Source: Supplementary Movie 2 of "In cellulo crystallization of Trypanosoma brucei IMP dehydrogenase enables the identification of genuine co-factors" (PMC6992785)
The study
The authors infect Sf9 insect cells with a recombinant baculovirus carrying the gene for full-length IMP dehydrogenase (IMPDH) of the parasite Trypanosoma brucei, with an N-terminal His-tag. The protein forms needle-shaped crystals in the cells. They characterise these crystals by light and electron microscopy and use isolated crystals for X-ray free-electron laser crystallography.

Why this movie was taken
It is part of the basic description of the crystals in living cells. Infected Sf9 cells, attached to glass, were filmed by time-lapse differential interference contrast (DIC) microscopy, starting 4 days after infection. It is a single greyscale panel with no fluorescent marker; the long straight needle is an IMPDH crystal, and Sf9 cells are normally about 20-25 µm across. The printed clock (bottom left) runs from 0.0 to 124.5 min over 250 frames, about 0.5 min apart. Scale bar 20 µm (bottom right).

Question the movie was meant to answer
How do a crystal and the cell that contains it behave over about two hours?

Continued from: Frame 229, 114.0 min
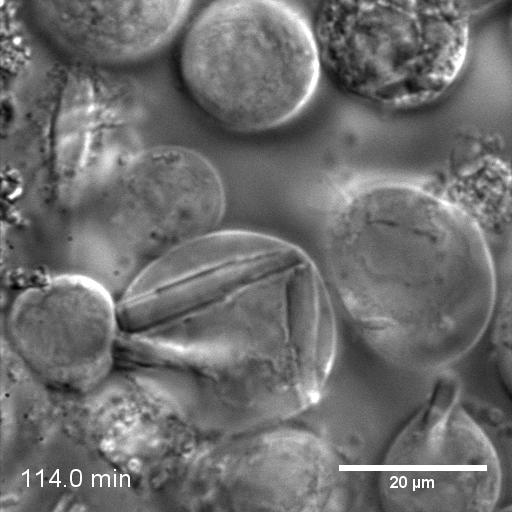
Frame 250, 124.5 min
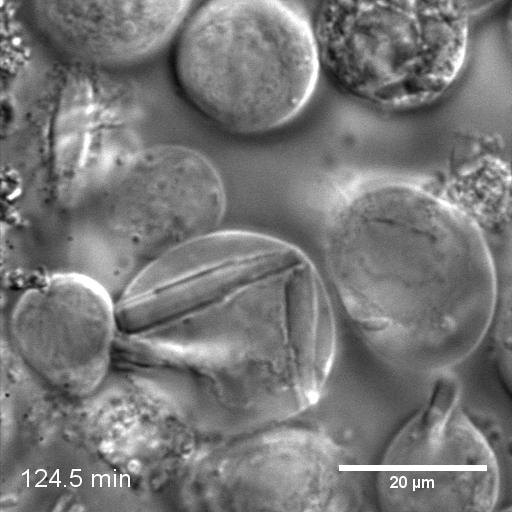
The braced host reaches the end of the movie intact: both crystal pieces keep their length, angle and meeting point to within about 0.3 µm, and the closed corner has now held for about 41 minutes. Over two hours the crystal slid, apparently broke and turned with its cell, without detectable growth or dissolution. Membrane and cortex evidently tolerated these loads without visible lysis, though slow IMPDH addition remains possible. A scalloped boundary becomes clearer in the host's lower cytoplasm, through internal rearrangement or a slightly different focal depth.

The small neighbour is still active. Its lower end tapers by 117.5 min, broadens around 119 min, and ends as a blunt point, with the far side drawn in by about 0.4 µm. Its nucleus and lower end still swing at intervals of about 5-6.5 minutes, so the contraction rhythm loosely continues, though its last cycle is slower and smaller. In the round cell resting on the host, vesicles beneath the far rim appear at 116-117.5 min, then fade, again suggesting movement through focus.

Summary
Baculovirus makes Sf9 cells overproduce trypanosome IMPDH, which packs into needles. The cell's membrane and cortex must then carry a stiff rod. At 0 min the host was drawn out along a needle about 60 µm long. From about 2.5 to 45 min the needle slid lengthwise through the cell as one piece, by roughly 10 µm in all, then slowed and paused, with its outer part no longer in line with the inner part. Unequal cortical or membrane tension probably drove this, though an outside pull is possible. Between 55.5 and 56.0 min the crystal apparently broke, and by 58 min the host had rounded up around a 25 µm piece and a second piece. The second piece turned along the rim, abruptly at 66-66.5 min and then gradually, and by 83.5 min it had pushed the cortex into a corner. This braced arrangement held to 124.5 min without visible lysis. Meanwhile, from about 35 min, the small neighbour changed shape in repeated cycles of roughly 5-6.5 min, less regular in mid-movie, probably by cortical contraction.

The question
The movie answers partly. The crystal behaves as a movable but breakable rod, and the cell as an elastic, mobile container that survives sliding, apparent fracture and lasting point load. The frames at 0 and 50.5 min show sliding and deformation; 67 min shows rounding around angled pieces; 103 and 124.5 min show the stable brace. The authors' description says that growing tension on the membrane broke the crystal and that the pieces went on growing. The misaligned rod and the instant recoil fit a load-driven break, but the half-minute sampling cannot order the two. Growth is not seen here: the needle's length was constant within about 0.3 µm over the first 12.5 min, and the pieces changed by no more than about that from 90 min on. In the same study's Movie 1 the exposed end of another needle advances roughly 3 µm per hour, perhaps partly by sliding; such a rate should have shown. Slower growth, or growth in depth, remains possible, because the tip left the field, pieces tilted and focus changed. The visible pieces total only about 44 µm, so some crystal is unaccounted for. DIC cannot identify the driving forces, and this is one host cell.

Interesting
First, the needle may have broken at an existing flaw. At 50.5 min it narrows about 25 µm from its blunt end, matching the later long piece, and this waist lies inside the host rather than at its exit. It could be a lattice defect or two joined crystals. Confidence is moderate to low; three-dimensional imaging before and after breakage, plus electron microscopy of such waists, would test it.

Second, the host may contain another crystal. A streaked, rod-like structure lies below the long piece at its blunt end from about 58.5 min, and a bright ledge lies beneath the needle at 50.5 min. Because the streaks appear as the cell rounds up, folds of slack membrane are at least as likely. Confidence is low; a membrane dye with confocal stacks, or electron tomography, would decide.

Third, the small neighbour's rhythmic shape changes suggest that cortical contractility persists late in infection. They began before the break and did not follow the crystal. Round mouse blastomeres show comparable periodic cortical contractions (PMC8982894). Confidence is good for the rhythm, low for actomyosin as its cause. Labelled actin and myosin inhibition, compared with uninfected cells, would test it.

